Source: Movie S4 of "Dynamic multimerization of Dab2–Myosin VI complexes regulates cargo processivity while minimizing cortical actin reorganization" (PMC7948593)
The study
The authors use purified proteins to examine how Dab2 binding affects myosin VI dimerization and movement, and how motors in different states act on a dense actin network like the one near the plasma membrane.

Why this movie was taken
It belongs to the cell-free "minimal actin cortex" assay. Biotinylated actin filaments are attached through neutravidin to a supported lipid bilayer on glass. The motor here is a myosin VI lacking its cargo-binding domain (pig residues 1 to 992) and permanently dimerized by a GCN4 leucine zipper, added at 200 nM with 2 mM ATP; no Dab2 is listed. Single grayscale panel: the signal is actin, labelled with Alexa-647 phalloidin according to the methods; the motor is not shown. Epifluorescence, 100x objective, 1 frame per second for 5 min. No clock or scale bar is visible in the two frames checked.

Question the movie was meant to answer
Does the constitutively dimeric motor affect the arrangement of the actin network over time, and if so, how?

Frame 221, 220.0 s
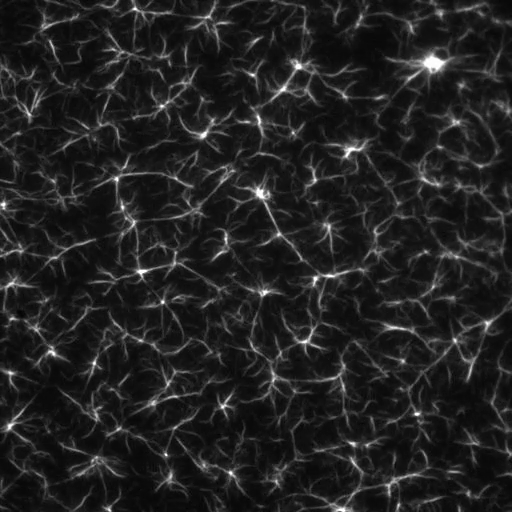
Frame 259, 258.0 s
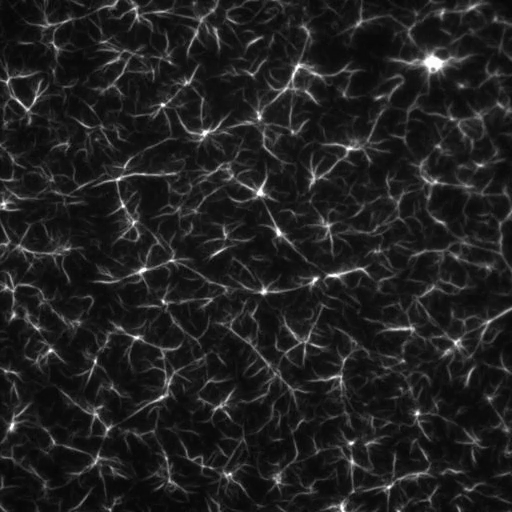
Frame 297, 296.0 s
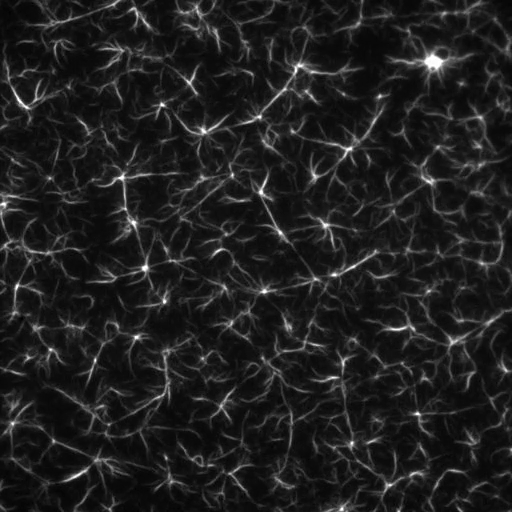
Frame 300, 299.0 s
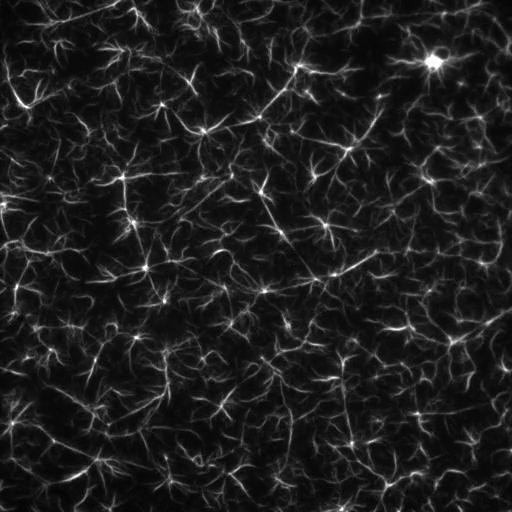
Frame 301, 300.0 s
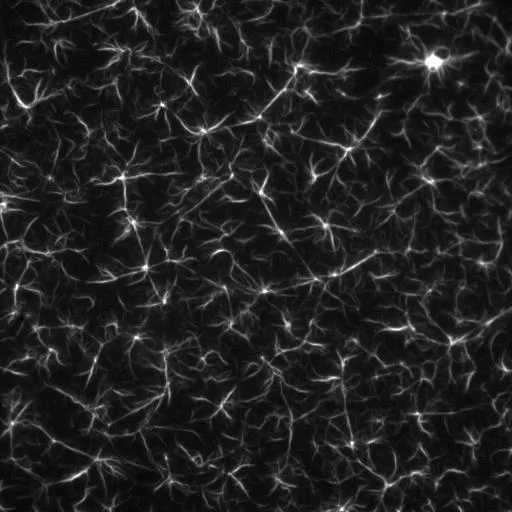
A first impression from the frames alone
An isolated short actin bundle bends from a straight rod into an arc with no obvious anchor at either end. A short, dense bundle begins as a limb of a small star (about 188-214 s) and lies nearly free by about 240 s. It is almost straight from 248 to 274 s, slightly bowed by 282 s and a clear arch by 296-300 s. Bending between two taut anchors would be ordinary, but no strong link is visible at either end; only a thin filament may touch one end in the last seconds. Known ways to bend such a bundle are thermal bending, buckling against membrane pins, or motors sliding filaments unevenly within it. Thermal bending should fluctuate both ways, whereas the sampled frames show a one-way rise. My inference is that dimers trapped inside the bundle may slide its filaments while biotin anchors hold part of it, giving bending at the scale of one bundle. Myosin VI is not usually discussed as bending bundles.

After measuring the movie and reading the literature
Actin rod bends, but was never isolated
One short actin rod does curve into an arch, but it keeps a faint link to a neighbouring actin star and about half of the bending comes after a second strand joins its end, so ordinary pulling within the network is the likelier reading, though the first half of the bend has no proven cause.

The cause cannot be tested from this movie: there is no motor channel, no ATP-free movie and only one rod. The one wider test I could run went against a simple tether story: across 38 measured short segments, stronger linkage did not go with more bending (Spearman -0.35).

The rod itself is real and it bends. From frame 242 to 301 its fitted curvature climbs from about 0.010 to 0.074 per pixel, about ten times the frame noise, and the rise remains when stricter masks leave out dimmer attached strands. Drift is half a pixel at most and no frames are repeated.

The claim that neither end has an obvious anchor is not confirmed. The gap between the rod's crown and the star above it holds more signal than two empty gaps in every sampled frame, though it thins to 10 grey levels near frame 282. A strand from the lower-right star then joins the right end: the weakest point of that gap is 8 at frame 286, 31 at frame 289 and 33-41 from frame 293 (visible). The final arch is the rod plus this strand. Afterwards curvature rises further, the path from rod to strand node shortens from 38 to 33-34 pixels and the rod turns.

The timing is mixed. About half of the curvature rise came before the join, the fitted break in curvature (frame 279) also precedes it, and the turn lags it: mean angle stays at 31 degrees through frames 290-295 and falls to 25 in frames 296-301. So the join can explain only the later half, and even there pulling is inferred. The earlier bow may be strain release or the upper tether; sliding by dimers inside the bundle is not excluded.

Such curvature change is not rare here: 12 of 47 tracked short segments in S4, this rod included, changed by at least 0.057 per pixel. Most of the 12 are parts of longer strands by eye, so they are not free rods. In S5, 1 of 34 changed by at least 0.060, but that network is denser and has another motor. S6 and S7 have no comparable rod.

The paper's text, Figures 6 and 7 and the supplement describe foci formation, not bundle bending. Motors deforming and buckling membrane-bound actin is known for myosin II. What remains new is small: one tethered bundle that bends in a myosin VI dimer network, cause unproven.

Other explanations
1. Dimers inside the bundle bend it by uneven sliding (first reader): about 8% as main cause. For: half the rise precedes the right-end join, at f280-284 the upper link is weakest while curvature is high, and linkage does not predict bending across tracks. Against: no motor channel; some link is always present; strands do join in the second half.
2. A joining filament makes one apparent arch: partly true, since the strand forms the right limb. As the sole cause about 5%: the rod's own curvature rises even with a mask at threshold 110, and its signal does not jump.
3. Thermal bending: under 5% for the full arch; change is about ten times frame noise and mostly one-way. S5 tracks vary less (median net 0.009 against 0.033), but S5 is denser with a different motor, so it is not a clean control. No ATP-free movie was available.
4. Strain release after leaving the upper star's elbow, with membrane pins holding the left end: plausible for the early half, untested.
5. Drift, splice or repeated frames: excluded.

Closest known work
Nearest: PMC3545444, Vogel 2013 (opened in passages). Same: motors deform and buckle membrane-bound actin in a minimal cortex; its model needs no rigid anchor. Differs: myosin II filaments, low ATP, single filaments, breakage. Left as new: only that a short bundle bends in a myosin VI dimer network, n = 1, without a shown cause.
PMC7948593 (opened): same movie; foci formation, not bundle bending.
PMC3388086 (opened in passages): myosin II rearranges crosslinked bundles, no membrane.
PMC9252981 (abstract opening only): theory of filament bending in contraction.
PMC6615854 (abstract opening only): simulated bundle shape changes.
Six searches found no paper on myosin VI bending an isolated bundle; that is a limited search.

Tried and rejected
Corrected on checking: an earlier draft gave 10 of 47 S4 tracks 'this rod included'. At the 0.060 cut those 10 exclude the rod, whose survey value is 0.057; at 0.057 it is 12 of 47 with the rod. Also withdrawn: the claim that rotation directly follows the join (it lags), and the use of the bent-track montages as evidence that capture causes bending, because linkage does not predict bending.
Rod curvature before f242 was not used, as the rod is fused to the star's elbow. The ridge-path measure to the upper star can run through the right end, so a straight line-scan with empty-gap controls was added. The survey threshold for S5 was rescaled. No pixel size was established for S4, so no micrometre values.

